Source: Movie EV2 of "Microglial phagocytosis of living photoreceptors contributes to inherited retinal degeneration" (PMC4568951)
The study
The authors use rd10 mice, a model of retinitis pigmentosa with a mutation in the rod-specific gene Pde6b, to examine how microglia, the resident immune cells of the retina, interact with photoreceptors during degeneration.

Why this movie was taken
It is one of several live recordings of microglia in the outer nuclear layer, the layer of photoreceptor cell bodies. Retinas from rd10, CX3CR1+/GFP mice aged P21-24 were freshly isolated, laid flat with photoreceptors uppermost and kept at 32°C in oxygenated Ringer's solution. Microglia express GFP (green). Hoechst 33342 labels all nuclei in the layer (blue). Propidium iodide (red) is excluded by viable cells and marks dying ones. Single panel; each frame is a maximum-intensity projection of a confocal stack, one stack per minute; the printed clock runs from 0 to 39 min. No scale bar is visible. The white arrow and asterisks were added by the authors; their meaning is not given in the text available.

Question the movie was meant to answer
How do microglia and their processes behave towards nearby photoreceptor cell bodies over time, and what is the propidium iodide status of the cells they contact?

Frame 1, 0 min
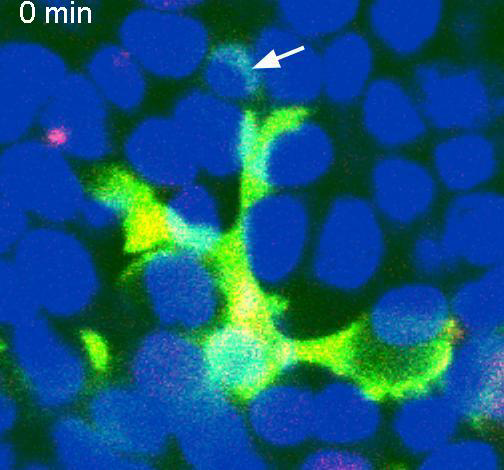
A microglial cell has settled among the rod cell bodies of a degenerating retina and is already gripping several of them. In a healthy retina, microglia live mainly in the inner and synaptic layers, surveying with fine, mobile processes, and the outer nuclear layer is largely free of them. In rd10 rods, defective PDE6 raises cGMP and the cells degenerate; at P21-24 rod loss is near its height, and microglia enter this layer. The experiment asks whether they only clear corpses or also take rods whose membranes still exclude propidium iodide.

Here the GFP-expressing cell has a compact soma and a few thick, branched processes, a form more typical of activated than resting microglia. One process ends in a broad cup beneath a Hoechst-labelled nucleus, resembling a phagocytic cup. Another forks, with one branch curving over a neighbouring nucleus, and faint GFP partly rims the arrowed nucleus just beyond the fork. Most nuclei, including the arrowed one, lack clear propidium iodide signal, so their membranes are probably intact. Distinct signal is limited to a small spot, two nuclei cut by the field edge (one overlapped by GFP, probably from another cell) and a few weakly stained nuclei, among them the one above the broad cup. Because depths are projected together, a single frame cannot separate engulfment from overlap or simple contact; movement over time should help.

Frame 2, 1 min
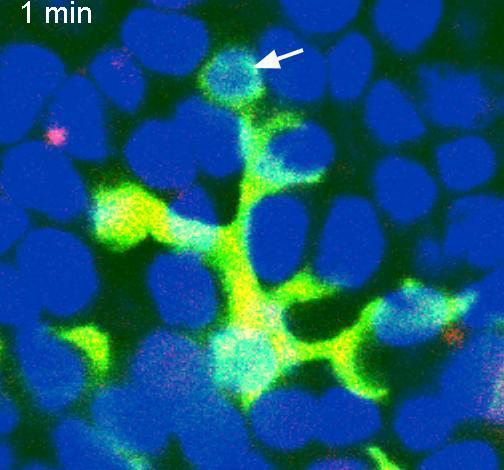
The microglial cell spreads cytoplasm around the arrowed rod nucleus within a minute: the faint partial rim is now a nearly complete GFP ring, with haze across the nucleus, joined to the forked process by a short neck. This fits a phagocytic cup, in other phagocytes driven by actin assembly beneath the advancing membrane, but the projection cannot show whether it has sealed. The nucleus lacks clear propidium iodide signal, so the microglia has probably enwrapped a rod whose membrane is still intact.

Elsewhere the cell redistributes its contacts. The broad cup loses its far wall while GFP spreads over the nucleus beside it, so the earlier cup was a transient form rather than a stable engulfment. A stub on the trunk lengthens to another rod, the fork's second branch now reaches along both sides of its neighbour, and the opposite process rounds up and loses its thin extension. Such speed suggests local cytoskeletal remodelling, with the soma nearly stationary.

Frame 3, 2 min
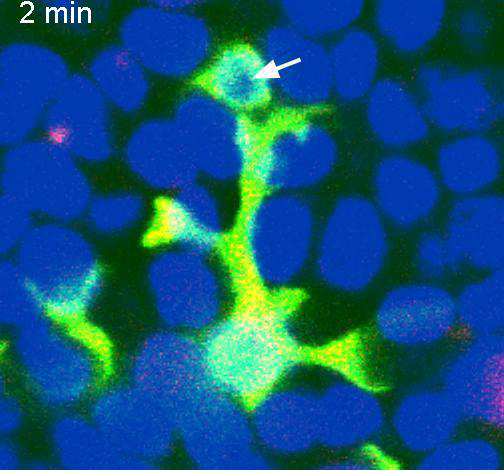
The microglial cell holds on to the arrowed rod while letting go of others, so most contacts look like brief sampling and only one is being consolidated. GFP thickens around the arrowed nucleus and closes over more of it, and a new pointed projection grows from its far side. The wrapping cytoplasm is therefore still remodelling, probably through actin, and the rod still lacks clear propidium iodide signal.

Elsewhere the cell withdraws. The rounded process shrinks to a short, flared tip and uncovers a nucleus where it lay, so that swelling was probably cytoplasm spread over a rod. GFP also largely leaves the nucleus beside the former cup, the trunk stub shortens, and the fork trades its lower branch for a longer upper one. Neither released nucleus shows clear propidium iodide uptake, so contact has not visibly broken their membranes.

A separate GFP-positive process, perhaps from another microglia, extends and splits into two arms cradling a propidium iodide-negative nucleus.

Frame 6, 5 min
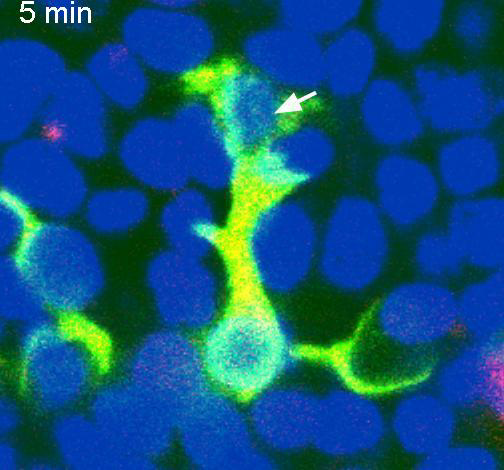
The microglial cell reopens its wrap around the arrowed rod and then seems to draw it inward, so capture is still reversible. The GFP ring breaks up over two minutes. Between 4 and 5 min the nucleus shifts about a nuclear radius toward the fork, where GFP lines one flank and patchily touches the other. Actomyosin pulling by the process could explain this, although tilting or a depth change hidden by projection could too. This corrects the last note: the contact persists, but the enclosure was not being steadily consolidated. The rod still lacks clear propidium iodide signal.

Other contacts cycle within minutes. The fork's branches embrace the neighbouring nucleus at 4 min, then largely withdraw, while the flared side process collapses to a stub. The soma's lateral process rebuilds its cup as two thin arms around a nucleus-free space, one reaching a faintly propidium iodide-stained nucleus. The separate process releases, almost encircles and reopens around its nucleus, then curves around another. Repeated probing probably precedes commitment to any one target.

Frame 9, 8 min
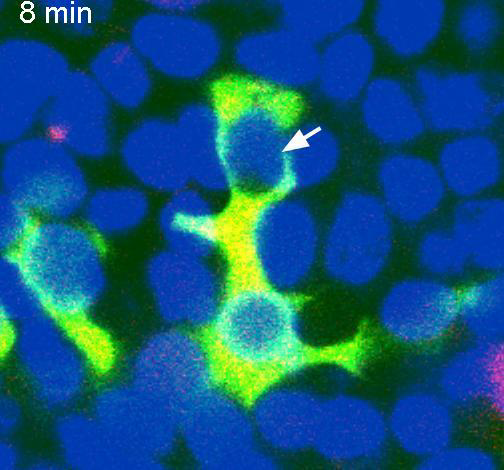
The microglial cell now pulls the arrowed rod inward while re-forming a cup around it, so this contact has become a mechanical grip. The rod nucleus shifts by more than a nuclear radius toward the soma while its neighbours barely move, which strengthens the case for pulling over tilt or drift. The fork shortens and the soma, previously almost stationary, edges toward the rod, suggesting actomyosin contraction along the process. GFP behind the nucleus gathers into a thick cap and two arms line its flanks, though a gap remains on one side. The rod still lacks clear propidium iodide signal.

The other contacts remain temporary. The lateral process sweeps around the faintly propidium iodide-stained nucleus by 7 min, then collapses to a flared stump by 8 min, leaving a patch of GFP on the nucleus's far side. A new process from the soma reaches another rod and withdraws. The separate process repeatedly embraces and releases its lower nucleus. Faint propidium iodide staining therefore does not ensure a lasting hold.

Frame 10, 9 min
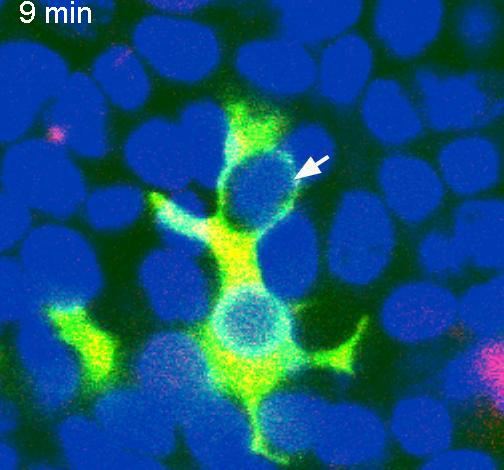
The microglial cell closes its cup around the arrowed rod while hauling it closer, so grip and enclosure now advance together. The rod nucleus moves about another nuclear radius toward the soma as the trunk shortens to roughly half its length, whereas most surrounding nuclei hardly shift. The flanking arms now meet the cap, completing a thin GFP ring around the nucleus. The cap itself shrinks and trails behind, probably as cytoplasm flows into the wrap or is pulled inward by actomyosin. The ring's earlier break-up, and the projection, leave open whether the cup has sealed. The rod still lacks clear propidium iodide signal.

The cell keeps exploring as it pulls: the trunk's side branch lengthens between neighbouring rods, and the soma sends a new thin process along another nucleus. The separate process releases its nucleus and retracts to a thick stump, and the GFP patch beyond the faintly propidium iodide-stained nucleus disappears. Neither nucleus shows an obvious rise in propidium iodide on release.

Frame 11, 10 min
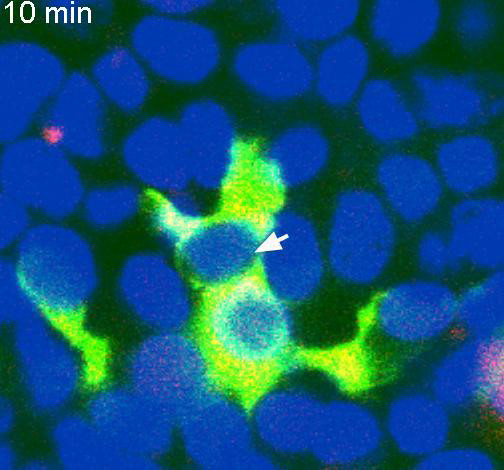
The microglial cell hauls the arrowed rod to its soma in the fastest step yet, moving the nucleus about a full nuclear diameter in one minute while its own nucleus stays nearly in place. The rod now occupies what was the GFP-filled trunk, and the side branch that left the trunk on the soma side of the rod now joins beyond it. The rod has therefore probably travelled within the process, with cytoplasm displaced outward into the thicker distal mass. This favours internalisation over surface pulling, although the patchy rim on one flank leaves sealing unproven. The nucleus lies more crosswise and the neighbour on that flank shifts aside, consistent with force in a crowded layer. The rod still lacks clear propidium iodide signal.

Probing continues: the lateral process returns to the faintly propidium iodide-stained nucleus, with GFP reappearing beyond it, the separate process cups its nucleus again, and the soma's thin lower process retracts.

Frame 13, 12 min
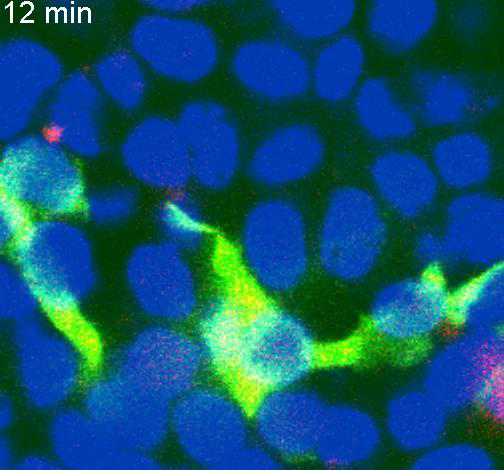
The microglial cell takes the arrowed rod into its soma, so internalisation is now much the best reading of the pull. By 11 min GFP rims the rod nucleus, which looks smaller and rounder, probably from compression or rotation. By 12 min it is no longer distinct: overlapping Hoechst and GFP fill the soma beside the microglial nucleus, which has shifted aside. The rod has probably slid in next to it under a cover of cytoplasm, though projection cannot prove a sealed phagosome. No clear propidium iodide rise accompanies entry, but GFP-rich areas also look reddish, so weak uptake could be missed. The distal mass shrinks to a tapered process with a thin side tip, as cytoplasm probably flows back.

Probing elsewhere continues despite this load. GFP now lies on both sides of the faintly propidium iodide-stained nucleus, with a strand beyond it that may belong to another cell. The separate process lengthens and wraps much of a new propidium iodide-negative nucleus.

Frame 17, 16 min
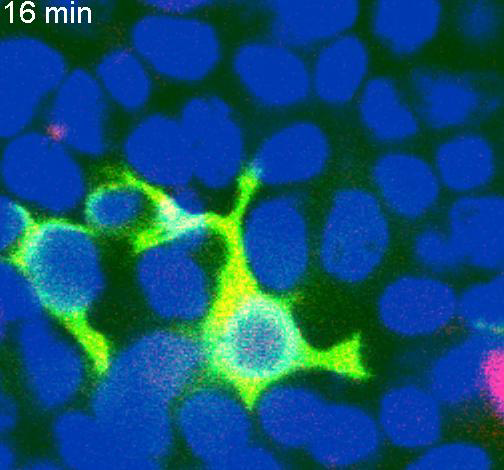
The microglial cell is already probing for another rod within minutes of taking in the last, so one meal does not end its search. The arrowed rod no longer has a clear outline, but a dim, blurred Hoechst-positive body still abuts the soma's nucleus, plainest at 14-15 min. It is probably the rod lying out of focus, although haze from a neighbouring nucleus could contribute; digestion this fast is unlikely. The one sharp nucleus, ringed by GFP and probably the cell's own, begins to show faint propidium iodide signal at 15 min.

Cytoplasm returns to the distal process, which retracts at 13 min, regrows past neighbouring rods by 14 min, then turns and forks. By 16 min one arm nearly encircles a small propidium iodide-negative nucleus, an early cup that may yet reopen. A long lower process forms and withdraws in the same period.

The lateral process lets go of the faintly propidium iodide-stained nucleus by 14 min while GFP persists beyond it, supporting a second cell there. The separate process sheds its upper nucleus and largely wraps the lower one. At the field edge, a nucleus stained with propidium iodide since the start is now strongly stained and sharply outlined, without a visible GFP wrap at 16 min.

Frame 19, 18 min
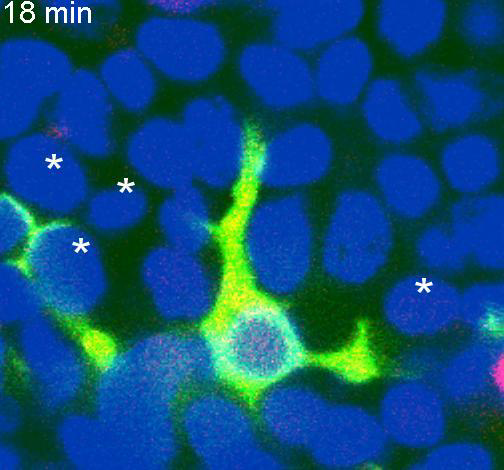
The microglial cell abandons its newest cup and reinvests in another branch, so even near-complete encirclement does not commit it to engulfment. The GFP ring around the small rod nucleus opens by 17 min, leaving a blunt funnel and one prong. By 18 min only a stub remains at the trunk, faintly overlapping a nearer nucleus. The released nucleus keeps its place and lacks clear propidium iodide signal, unlike the arrowed rod, which was pulled in. Over the same two minutes the upper branch thickens and lengthens between other rods, probably as cytoplasm and actin assembly shift toward it.

The lateral process keeps its flared end and extends a longer upper arm. The separate process loosens its hold on the lower nucleus, its GFP rim thinning while cytoplasm gathers in a rounded end. Near the faintly propidium iodide-stained nucleus, GFP at the field edge forms two arms at 17 min, then shrinks to a patch, further supporting a second cell there. The blurred Hoechst signal beside the soma's nucleus now merges with that of a hazy neighbouring nucleus, so the ingested rod still cannot be outlined; propidium iodide signal in the soma's own nucleus strengthens slightly by 18 min.

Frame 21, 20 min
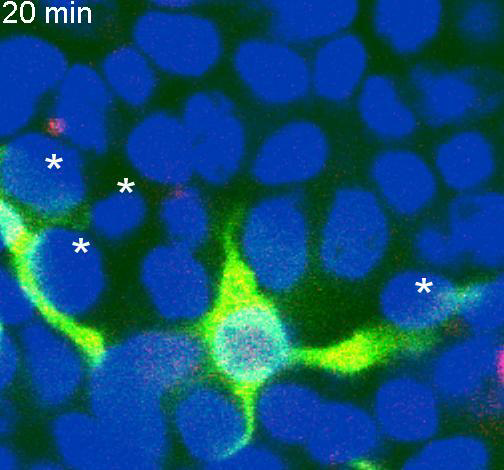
The microglial cell shifts its effort from the upper branch to the opposite and lateral processes, so it samples rods by trading extensions rather than enlarging overall. The upper branch, just thickened at 18 min, shortens sharply to two prongs by 19 min, then to a cone with one faint tip. By 20 min a new lower process curves along the edge of a propidium iodide-negative nucleus. The lateral process loses its upper arm, swells and tapers toward the faintly propidium iodide-stained nucleus. Cytoplasm released by the retracting branch probably feeds this growth, though local protrusion could suffice.

The faintly stained nucleus is now approached from two sides: GFP from the probable second cell breaks into patches at 19 min, then forms a strand over its far flank. The separate process thickens along one flank of its lower nucleus, and its GFP spreads onto the asterisked nucleus above, with a short arm between the two. Neither shows clear propidium iodide uptake, and neither is visibly pulled, so these remain contacts rather than captures.

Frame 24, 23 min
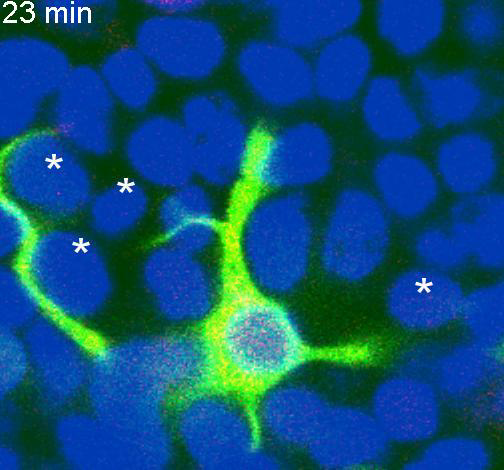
The microglial cell reverses its last shift, rebuilding the upper branch while its lateral process shrinks, so a withdrawn process is not a closed search path. The branch regrows as a thick column within one minute, then reaches the flank of a more distant rod nucleus by 23 min, slightly overlapping it. From 22 min it also sends out a thin side arm that curves over a small nucleus. Protrusion this fast probably combines actin assembly with cytoplasm flowing outward. Neither target shows clear propidium iodide uptake or is pulled in.

The lower process collapses to a stub at 21 min, then regrows as a thin, straighter one. The lateral process briefly raises an arm at 21 min, then narrows. The probable second cell also withdraws, freeing the faintly propidium iodide-stained nucleus from both sides with no obvious rise in staining.

The separate process loses its short arm between the two asterisked nuclei, but by 23 min its GFP arcs around the upper one's outer margin, perhaps starting another cup.

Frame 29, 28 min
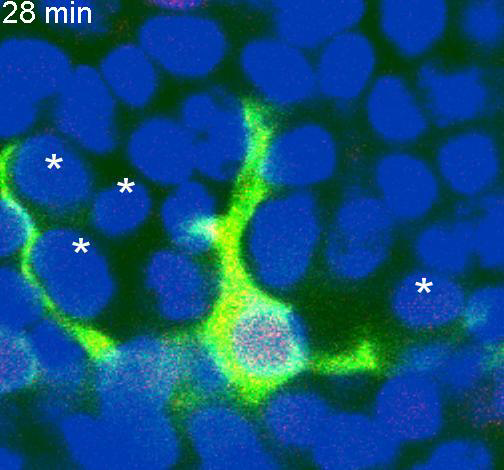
The microglial cell shares its search with its neighbours, so one rod can be sampled in turn by processes that probably belong to different cells. By 24 min its side arm has forked, and one prong arches over the small asterisked nucleus to its far side. Both prongs retract by 26 min, leaving a short, broad stub over the nearer nucleus. A separate GFP strand then lies in the gap between the small and upper asterisked nuclei at 26-27 min and vanishes by 28 min; it probably belongs to the separate process, though an out-of-plane link is possible. That process also sends a brief arm around the lower asterisked nucleus at 25 min, then thins along it.

The faintly propidium iodide-stained nucleus is again approached from both sides, with the lateral process reaching toward it at 27 min, but is not enclosed. None of these nuclei is pulled or clearly gains propidium iodide.

By contrast, the soma's GFP-ringed nucleus keeps gaining propidium iodide, and by 28 min the signal is plain there. Its GFP level is steady, so this is not spill-over from GFP. The cell may be losing some membrane integrity, or the ingested rod may be staining over or under its nucleus. It still keeps its upper branch and moves: the soma broadens over an adjacent Hoechst-positive area at 26 min, then narrows.

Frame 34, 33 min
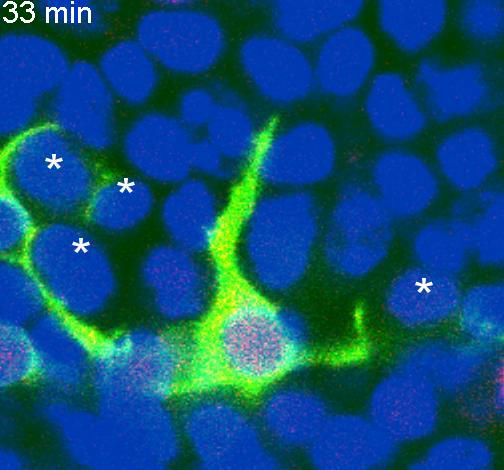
The probable neighbouring microglial process now holds one rod while repeatedly probing the next, so stable contact and rapid sampling can coexist in one small territory. Its GFP arc stays over the upper asterisked nucleus through 29-33 min, yet never closes on the near side. In the gap beside the small asterisked nucleus, a GFP strand appears at 30 min, vanishes, returns at 32 min and is a faint curve along that nucleus by 33 min. This suggests repeated protrusion, or a process dipping in and out of the imaged depth. A GFP-ringed nucleus, perhaps this neighbour's soma, is now visible at the field edge and gains propidium iodide, as the central soma's nucleus continues to do. No asterisked nucleus is pulled in or clearly gains it.

The central microglia's side stub sends out thin prongs at 29-30 min, then nearly disappears, while its upper branch tapers to a point. Beside that branch, a nucleus that has been splitting around a central gap now appears as several small propidium iodide-negative bodies, through fragmentation or a depth shift. The lateral process and the probable second cell nearly meet beneath the faintly stained nucleus at 29-30 min, then part; an upright arm follows at 33 min. The soma also spreads over an adjacent GFP-hazy nucleus.

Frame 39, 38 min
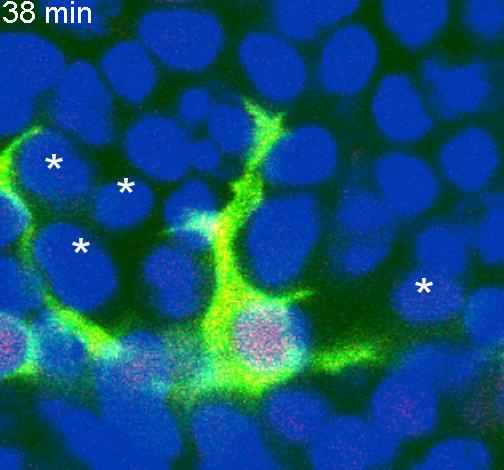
The microglial cell restarts its search in several directions at once, so more than 20 minutes after taking in a rod it still probes without capturing another. From 36 min the side stub on its trunk regrows over the nearer rod and extends a thin tip, while the upper branch, after slimming, splits into two prongs between rods. A fine spike also grows from the soma beneath a large nucleus. These separate sites suggest local actin-driven protrusion. The cell does this although propidium iodide in its soma's nucleus rises further, so any leak has not stopped its motility or emptied its GFP.

The lateral process loses its upright arm by 34 min, then thickens, thins and lengthens without enclosing the faintly propidium iodide-stained nucleus; GFP on that nucleus's far side fades.

The neighbouring process's strand in the gap is gone by 34 min, and its arc over the upper asterisked nucleus largely disappears at 37 min, returning at 38. That hold is therefore less stable than I suggested, unless the process briefly left the imaged depth. No asterisked nucleus is pulled in or clearly gains propidium iodide.

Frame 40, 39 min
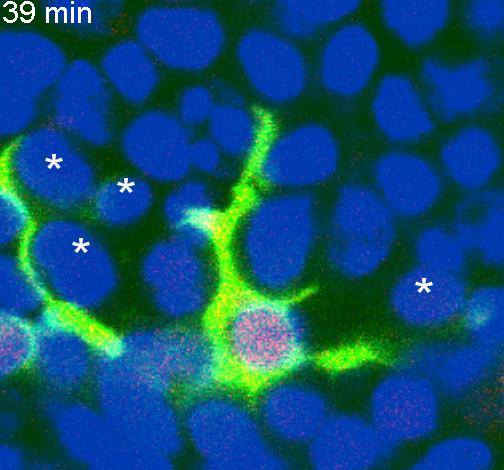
The microglial cell ends the recording still trading one probe for another, with no second capture. Its upper branch merges two prongs into a single blunt tip, the side stub loses its thin tip, and the soma draws back cytoplasm that lay over the neighbouring hazy nucleus. Meanwhile its fine spike persists, and the lateral process gathers GFP in its outer part while its neck stays so thin that it looks almost cut off, probably through local actin turnover at each site.

The neighbouring process thickens into a continuous band along the lower asterisked nucleus while its arc over the upper one shortens. Faint GFP returns between them and along the small asterisked nucleus, continuing its repeated sampling. GFP also reappears beyond the faintly propidium iodide-stained nucleus, probably from the second cell.

None of the asterisked nuclei is pulled in or shows a clear propidium iodide rise, whereas the soma's own GFP-ringed nucleus is now plainly stained. Across the movie, many rods were touched but only the arrowed one was drawn in, without clear propidium iodide signal beforehand. This supports uptake of a rod with an intact membrane, but not that the rod was healthy: propidium iodide misses early stress signals such as exposed phosphatidylserine.

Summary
Microglia in this degenerating outer nuclear layer extend and retract processes within minutes, touching many rods but capturing few. The central cell wrapped one propidium iodide-negative rod at 1 min. It loosened that wrap by 5 min, then re-formed it while pulling the nucleus inward (5-8 min), its soma nucleus meanwhile shifting about half its diameter toward the rod. By 9-10 min a GFP ring enclosed the rod and carried it to the soma at up to about a nuclear diameter per minute; by 12 min it was only a dim Hoechst-positive body beside the soma's nucleus, traceable as a blur to about 19 min. Actin-driven protrusion and actomyosin contraction probably powered this capture.

The cell resumed probing almost at once. At 16 min it nearly encircled a second rod, then released it by 17-18 min, and it kept trading one process for another until 39 min. A probable neighbouring cell held or sampled the asterisked rods, sometimes touching the same ones. No other rod was seen being drawn in. The soma nucleus became gradually propidium iodide-positive from about 15 min.

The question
The movie answers this partly. Processes behave dynamically: they touch, cup, release and revisit rods (16, 23 and 39 min), and once they enclose and pull one in (0-12 min, clearest at 8-10 min). Most contacted rods lack clear propidium iodide signal, including the captured one until it enters the soma; one asterisked nucleus is faintly stained throughout. A strongly stained nucleus at the field edge was also overlapped by GFP at times (0, 3, 7 and 12 min). Microglia therefore contact cells of either status, and probably engulf rods whose membranes are intact.

Projection leaves phagosome sealing unproven, and the rod's later fate is unresolved. Only one capture occurred, and propidium iodide exclusion does not exclude early apoptosis or exposed "eat-me" signals.

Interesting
1. The soma nucleus's propidium iodide signal rises about threefold between 11 and 39 min while its GFP stays level, so spill-over does not explain it. A GFP-ringed nucleus at the field edge also gains stain after 26 min. Microglia may be losing membrane integrity; retained GFP and continued motility argue against gross lysis and would fit a selective route, as P2X7 activation causes non-lytic uptake of cationic dyes in cultured human microglia (PMC6247771). Alternatively, an overlying ingested rod may be staining: in a related rd10 study, engulfed rods sometimes became propidium iodide-positive inside the phagosome (PMC4958518). Confidence is high for the signal, low for its cause. Single optical sections, recordings without prior capture and a P2X7 blocker could test this.

2. A nucleus beside the upper branch shows a cleft at 12 min, a widening central gap after 20 min and several small bodies by 30-39 min, without clear propidium iodide. This could be apoptotic fragmentation that microglia did not clear, or small nuclei separated by a depth shift. Confidence is low to moderate. Three-dimensional tracking with a caspase-3 reporter could distinguish these.

3. Near-complete encirclement led to capture at 9 min but to release after 1 and 16 min. Commitment may require phosphatidylserine or firm integrin adhesion; in neuronal-glial cultures, blocking the phagocytic vitronectin receptor prevented TNF-induced loss of live neurons (PMC4158418). Confidence is moderate for the difference, low for its cause. Live annexin V imaging and vitronectin-receptor blockade could test it.

